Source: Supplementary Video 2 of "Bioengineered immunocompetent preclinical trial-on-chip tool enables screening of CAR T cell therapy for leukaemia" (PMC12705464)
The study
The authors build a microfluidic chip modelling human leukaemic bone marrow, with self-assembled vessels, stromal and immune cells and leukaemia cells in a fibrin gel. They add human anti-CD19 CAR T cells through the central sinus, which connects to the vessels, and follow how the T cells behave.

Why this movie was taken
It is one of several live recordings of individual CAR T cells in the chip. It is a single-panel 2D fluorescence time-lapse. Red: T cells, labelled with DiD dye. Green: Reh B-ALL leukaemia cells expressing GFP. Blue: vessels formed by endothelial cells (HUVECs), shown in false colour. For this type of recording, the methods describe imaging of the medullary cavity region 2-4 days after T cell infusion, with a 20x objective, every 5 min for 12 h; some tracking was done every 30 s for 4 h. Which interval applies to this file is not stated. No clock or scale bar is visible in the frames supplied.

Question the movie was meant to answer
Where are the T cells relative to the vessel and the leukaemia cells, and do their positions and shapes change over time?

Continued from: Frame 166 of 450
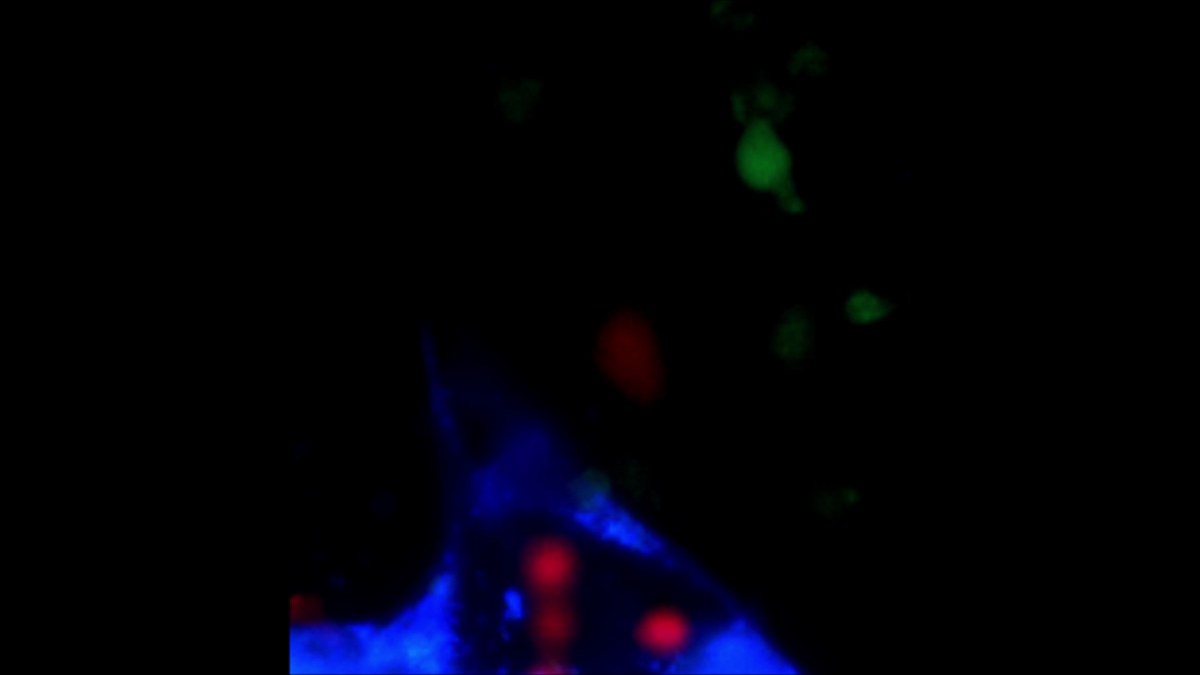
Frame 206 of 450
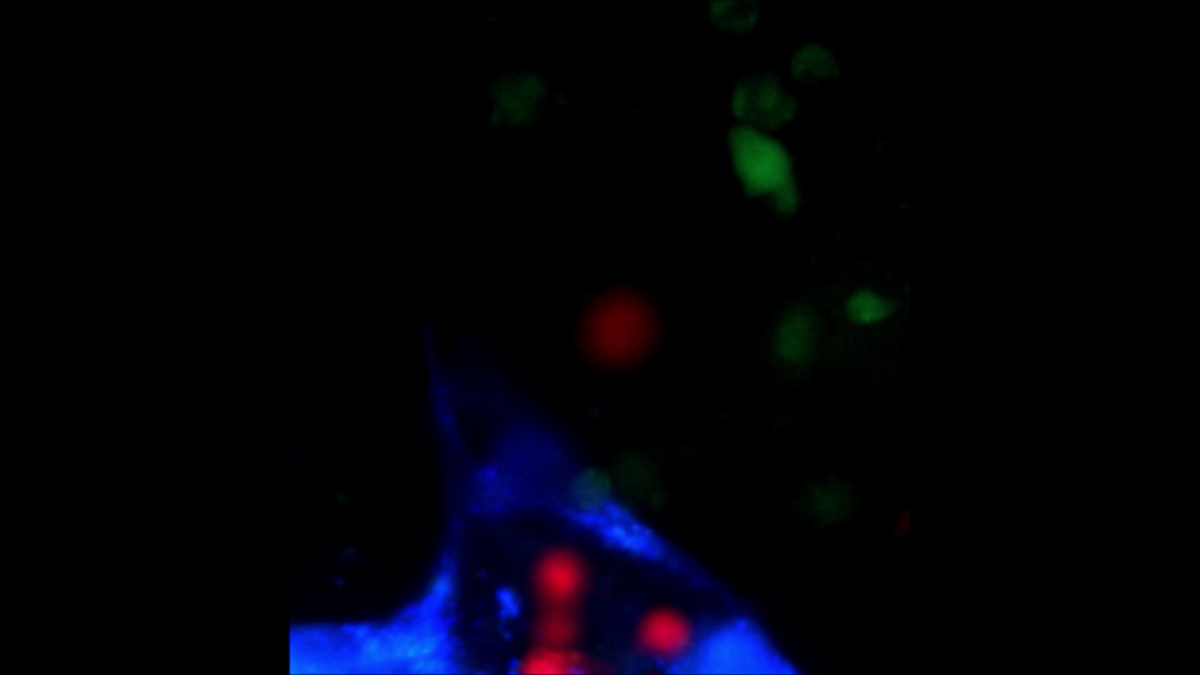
The migrating T cell holds its place sideways while probably moving in depth, first farther from the focal plane and then back toward it. It drifts away from the vessel by less than a cell width as its oval outline shortens and fades, then stays put as a blurred disc. Its DiD signal bottoms out and then nearly trebles, whereas the T cells in the vessel outline brighten by only about a tenth, so a field-wide change in signal cannot explain the recovery. Bleaching or death is also unlikely, because the dye signal returns. Loss of front-rear polarity would fit another pause, but defocus or an end-on view could hide protrusions. No Reh cell touches it, so a killing synapse is unlikely.

The T cell at the vessel's outer border is more active: it elongates, passes over the bright endothelium, and is gone soon after. It may be crawling on, over or under the wall; this view cannot establish entry into the vessel. DiD signal later spreads among the lowest T cells in the outline, but I cannot link it to that cell. The other cells there stay round.

The brightest Reh cell absorbs its knob, then forms a broader lobe, still GFP-positive and uncontacted.

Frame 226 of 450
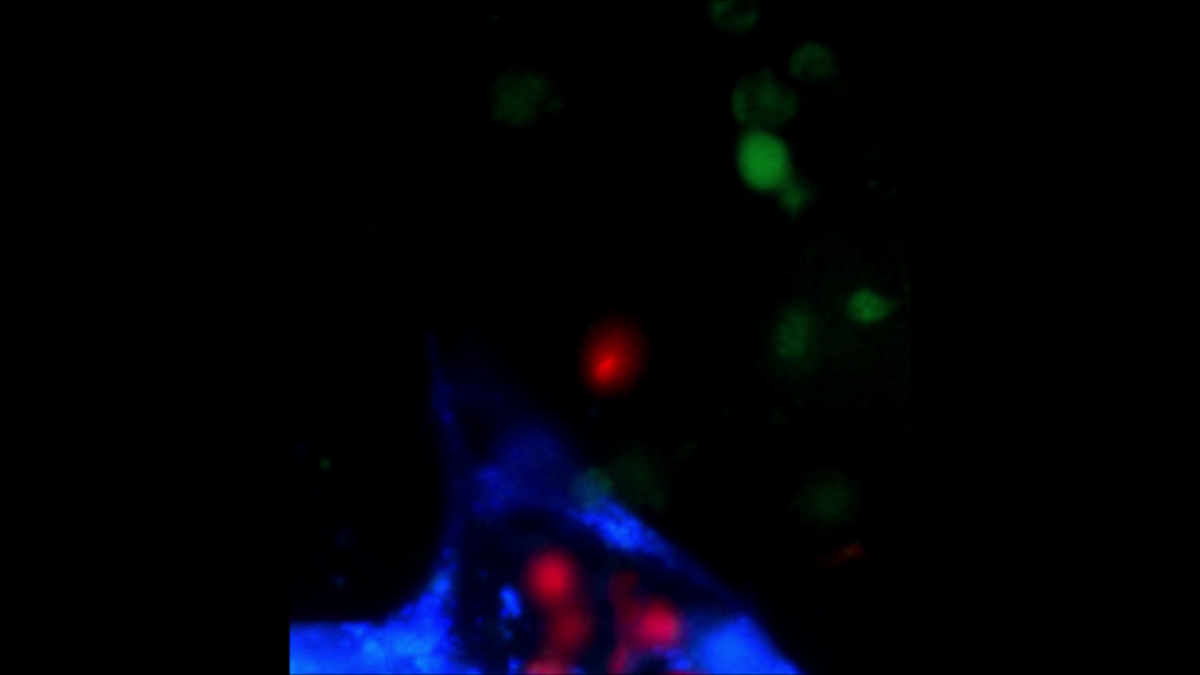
An actively crawling T cell now appears within the vessel outline, where the others have stayed round. A faint, irregular DiD-labelled process emerges from the lowest group, then quickly extends alongside the rightmost round cell, ending in a blunt lobe. This is probably an actin-driven front probing the lumen or the wall's surface; depth is unresolved and no crossing is visible. Its round neighbours shift slightly, perhaps nudged.

The migrating T cell in the gel drifts toward the vessel by less than its own width while its disc becomes oval. A sharp streak then appears in its vessel-facing half, so part of it has probably returned to focus. The elongating outline suggests that it is polarising again, or that defocus had hidden a polarity it never lost.

A T cell at the matrix edge enters as a thin, stretched body and crawls toward the vessel by about one cell width, passing a dim Reh cell without clear contact, then slips back a little. The brightest Reh cell rounds its body and narrows its lobe into a necked knob, still GFP-positive and without T-cell contact.

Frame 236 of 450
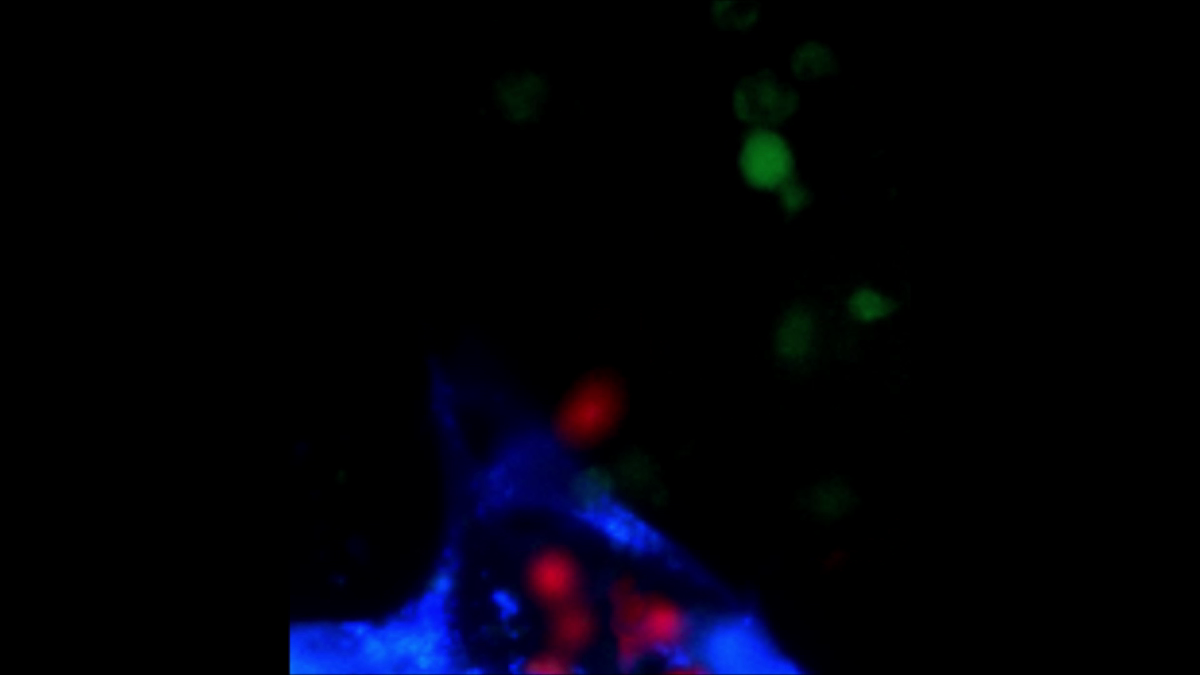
The migrating T cell in the gel is crawling again and makes a fast run to the vessel, ending with its leading edge against the faint endothelium at the tapered segment. It first moves by only about a third of a round T cell's width, then more than twice as far. Its oval body tilts until its long axis points at the wall. The sharp streak disappears early and a softer core returns, so the cell is probably still changing depth, and true contact with endothelium is unproven. Possible guides include an easy path through the fibrin or endothelial chemokines; chance is also possible, given its earlier reversals.

The T cell crawling within the vessel outline stops extending and broadens against its round neighbour, probably as cell volume follows the front. The T cell at the matrix edge creeps slightly toward the vessel as it fades, probably leaving focus. The other T cells in the outline stay round and none crosses the wall. The brightest Reh cell keeps its knob and GFP signal, still uncontacted.

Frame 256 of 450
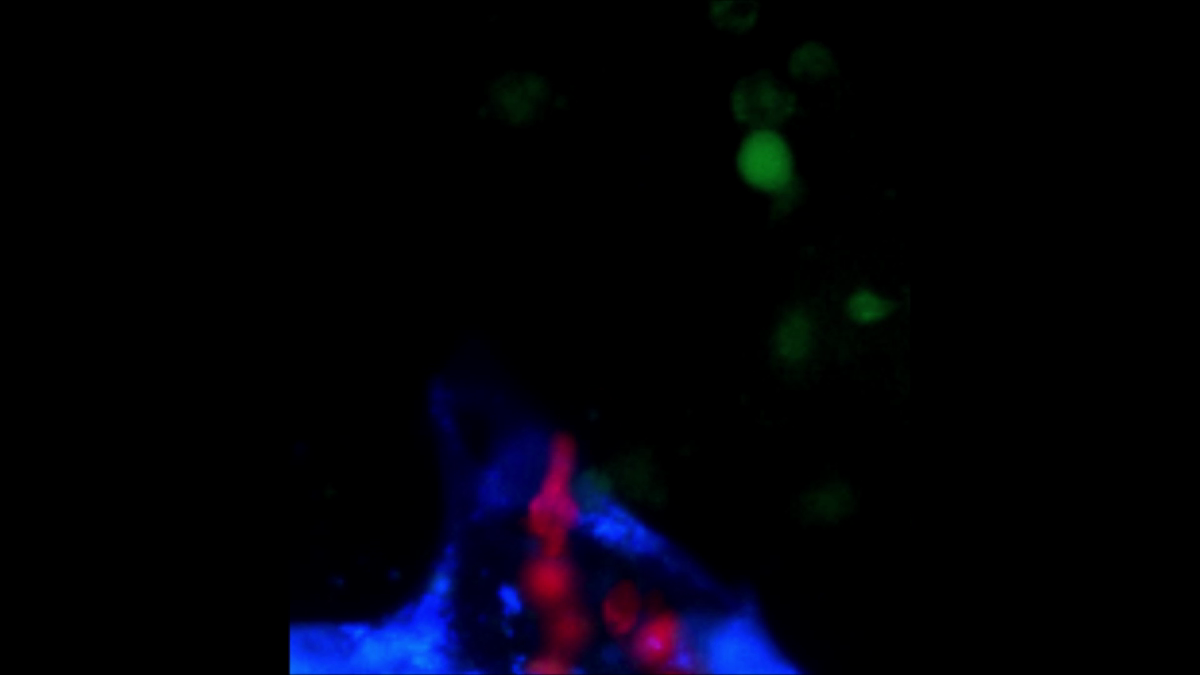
The migrating T cell moves onto the vessel and may be crossing its wall from the gel side, the reverse of the expected exit. Its oval body slides over the faint endothelium, then brightens and sharpens while sending a process toward the bright wall. The body stretches into a bent cord with its front along that wall. That branch then retracts as a broad, lobed front pushes into the dark lumen region and reaches a round T cell, leaving a narrow tail outside. Broad front and thin rear fit squeezing through an endothelial gap, probably by actin protrusion and myosin II contraction, but crawling over or under the vessel would look similar.

It passes beside the faint Reh cell at the wall without stopping, so no synapse is evident. The T cell crawling within the outline compacts into an oval, parting from its neighbour, which shifts slightly. The brightest Reh cell's knob fades into a dim taper; its body stays GFP-positive.

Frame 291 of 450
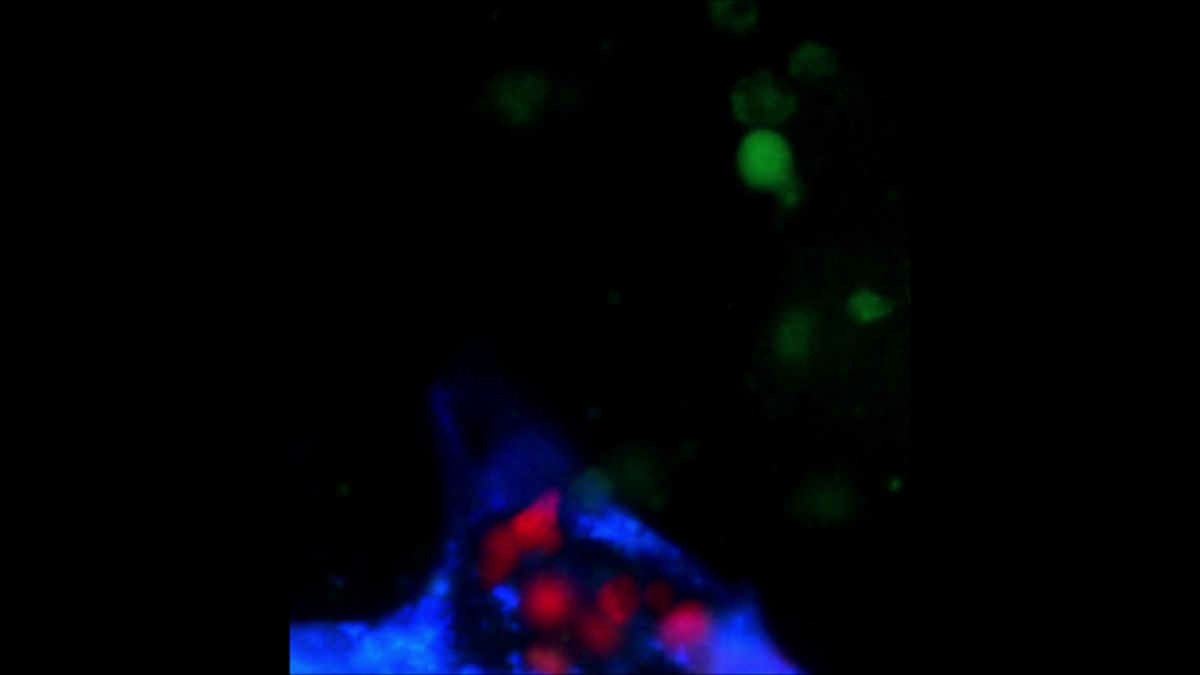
The migrating T cell brings most of its body inside the vessel outline, which strengthens the case for inward crossing of the wall. Its tail shortens steadily at the endothelium while volume gathers on the lumen side, with a waist between them midway, as expected if myosin II squeezes the body through a narrow gap. The front broadens against the round T cell, which is displaced deeper into the outline by about half its own width, far more than its earlier jitter, so the two cells probably meet at the same depth. The front then loses to a new lobe just inside the wall, and a dimmer extension carries the cell toward the opposite wall. A short tail still overlaps endothelium, so crossing looks incomplete; passage above or below the vessel remains possible.

A different T cell may be leaving at the side wall. A dim body beside the bright T cell there spreads outward over the endothelium: DiD signal over the wall rises about fivefold while it falls inside, and it reaches the outer border by the end. This fits outward transmigration, but crawling over or beneath the endothelium, which T cells do after crossing (PMC5810271), would look alike. The bright T cell broadens against the wall without crossing. The brightest Reh cell re-forms its knob, still GFP-positive and uncontacted.

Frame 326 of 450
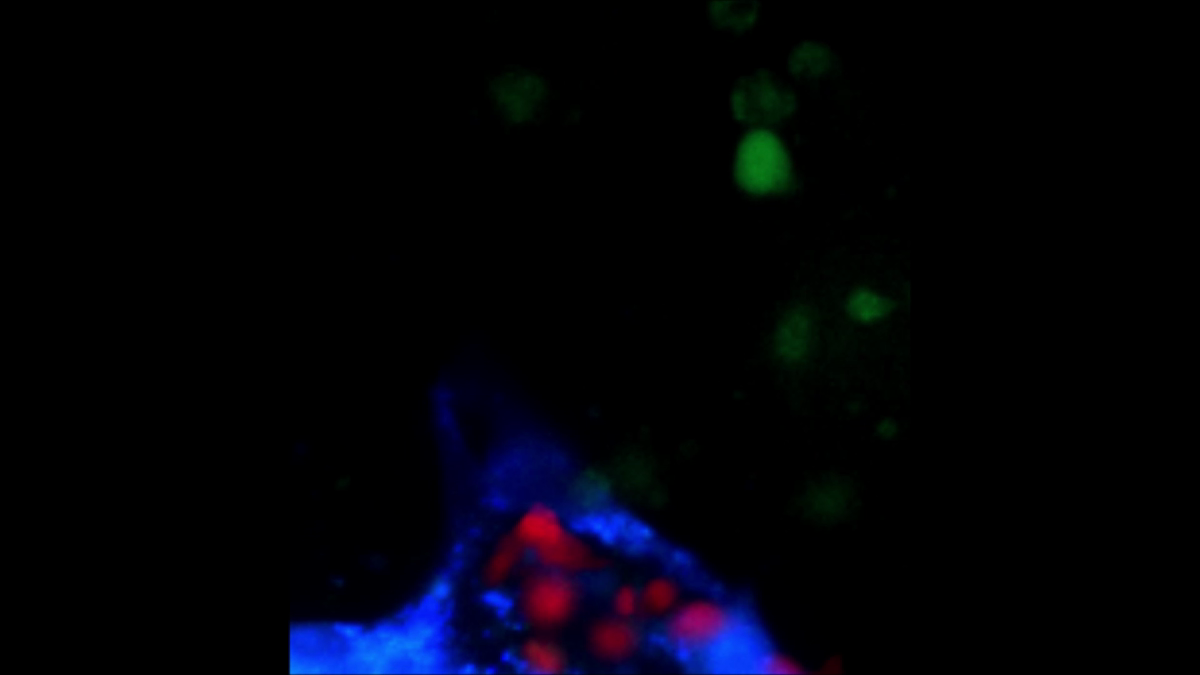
The migrating T cell finishes drawing its tail off the endothelium, then stalls just inside the vessel outline and tests several directions. The tail shrinks to a rounded rear, which supports inward crossing, though passage above or below the vessel is still possible. The extension toward the opposite wall retracts as new lobes grow along the near wall and toward the round T cell. The contact with that cell is brief and does not move it. The near-wall lobe then tapers and the opposite arm re-extends as a thin process, leaving two arms around a small endothelium-labelled spot. Probably two actin-driven fronts compete around this obstacle while the brighter body, likely holding the nucleus, waits.

The dim T cell at the side wall completes its outward passage in projection. Its DiD signal vanishes inside the wall, clears from the bright endothelium and gathers as one body at the outer border, which later slides toward the field edge. This inside-wall-outside order makes it the clearest candidate for exit so far, although passage over or under the wall is not excluded. Another DiD-labelled cell appears farther out, origin unseen. The bright T cell it left behind flattens and sends a pointed tip over the endothelium. The brightest Reh cell absorbs its knob into an egg-shaped body, still GFP-positive and uncontacted.

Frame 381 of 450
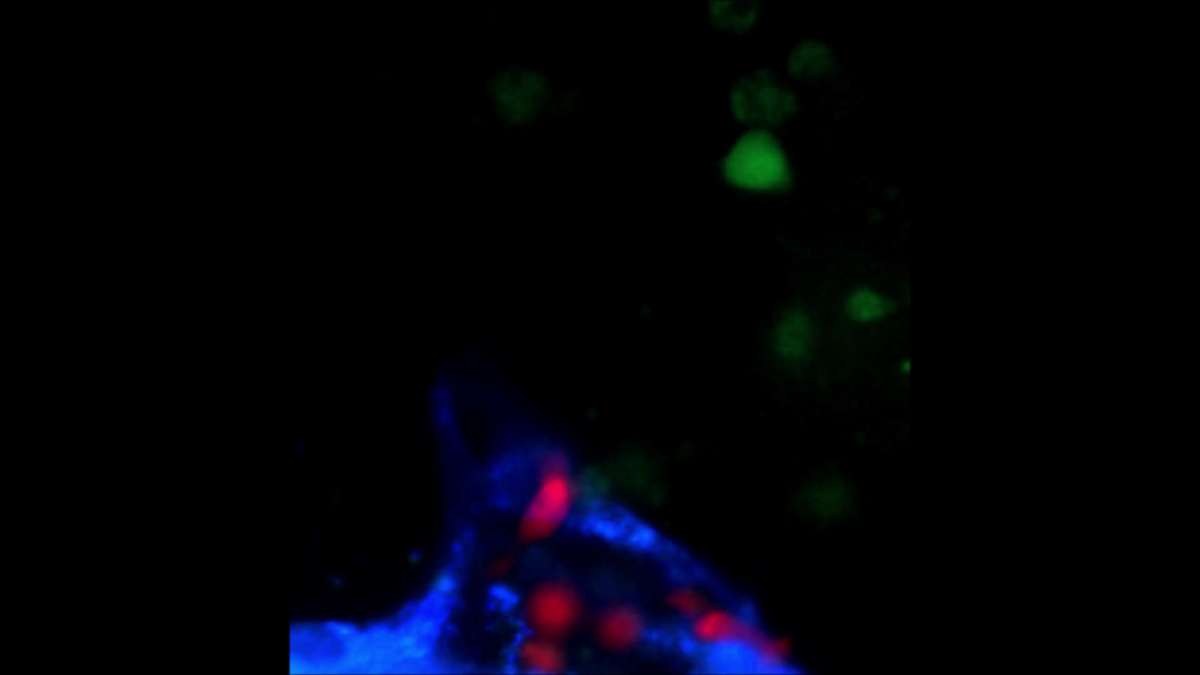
The migrating T cell resolves its two-arm contest, then reverses and heads back out over the endothelium where it came in. The near-wall arm withdraws first, while the opposite arm thickens and reaches an endothelium-labelled patch inside the outline. That arm then shortens, and the body surges onto the tapered segment by about one round T cell's width, trailing a thin tail. A dim front extends ahead. Probably an actin-driven front formed at the old rear, with myosin II pulling the rest after it. Re-using this route suggests an existing gap, but crawling over, under or just beneath the endothelium fits too, so crossing stays unproven. It passes beside the faint Reh cell without clear arrest, and that cell keeps its GFP signal.

The bright T cell at the side wall now follows the dim one outward. It pushes a thin process across the endothelium to meet the body already at the outer border. That body then leaves the field, yet the process keeps growing and ends as a small forked tip beyond the border, while the part inside loses about a quarter of its DiD signal. The tip therefore probably belongs to this cell, a second candidate for outward transmigration. A neighbour flattens toward the same wall. The brightest Reh cell broadens and rounds repeatedly, uncontacted and GFP-positive.

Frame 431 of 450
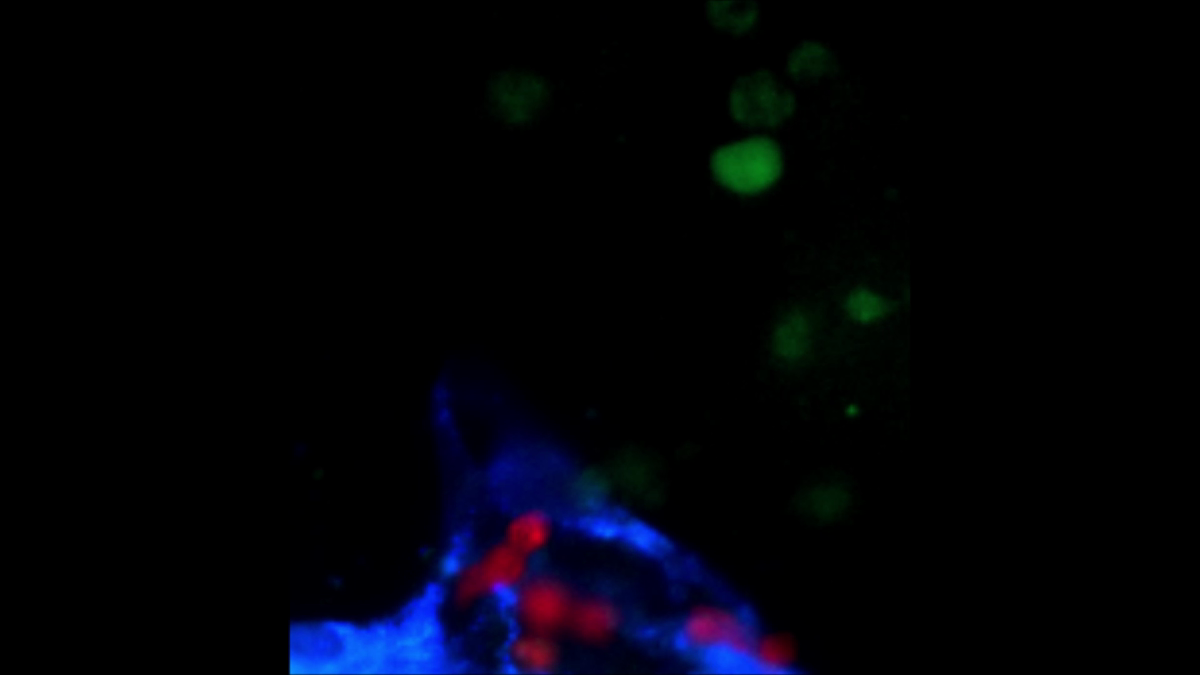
The migrating T cell aborts its exit and draws back inside the vessel outline, so the outward surge was another probe. Its dim front first thins over the tapered endothelium and then collapses. The old tail quickly swells into a broad lobe that reaches the opposite wall, and the cell then stays stretched between the two walls as a nearly straight rod. Probably actin protrusion took over at the former rear, and confinement holds the cell on this track. Late on, a bright, round knob forms at the near-wall end while the far end narrows, suggesting that volume is flowing back again. Depth, and therefore true crossing, remains unresolved.

The T cell at the side wall also draws back before trying again. Its outer part shrinks by more than half as the inner part brightens, then a round body swells at the outer border as the inner part dims. A dim bridge joins the two into a dumb-bell, and no T cell approaches from the gel in view, so cytoplasm flowing outward through a narrow passage is likelier than a new arrival. Its flattened neighbour slides onto the inner part and adds to the signal there. A round T cell shifts against its neighbour. The brightest Reh cell rounds up, still GFP-positive and uncontacted, so no killing is evident.

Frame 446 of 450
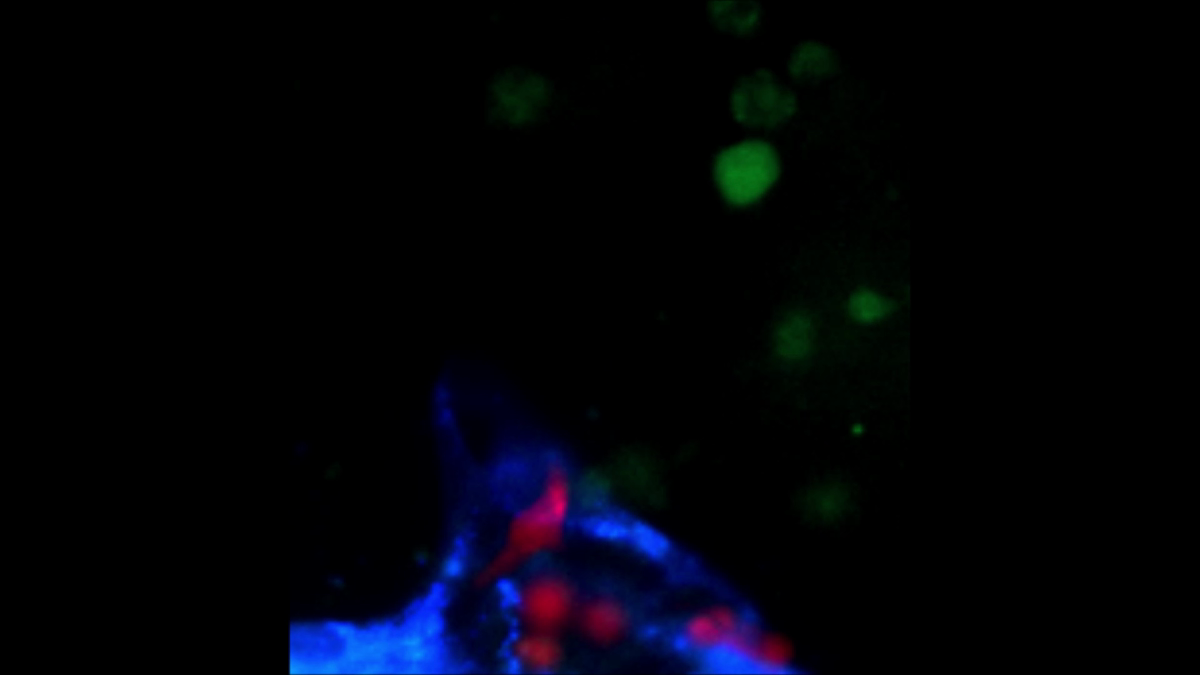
The migrating T cell turns back toward the gel and leads over the tapered endothelium again, confirming the return flow of volume suspected earlier. A pointed process grows from its near-wall knob, and the body fills in behind until the rod becomes a broad wedge. The front advances by about a round T cell's width. The rear withdraws by a similar distance, thinning into a tail that pulls away from the opposite wall and the endothelium-labelled spot. Probably actin drives the front while myosin II squeezes volume outward. Endothelial signal overlaps the front, perhaps where membrane hugs the T cell, but passage over or under the vessel looks the same. The front passes close to the faint Reh cell without clear contact.

At the side wall, the dumb-bell persists: the round outer body keeps its size and a dim bridge still joins it to the inner part, so passage has stalled partway or two cells lie in contact. The inner part looks two-lobed, probably because the neighbour that slid onto it still overlaps it. One round T cell shifts away from its neighbour. The brightest Reh cell changes shape, still GFP-positive and uncontacted.

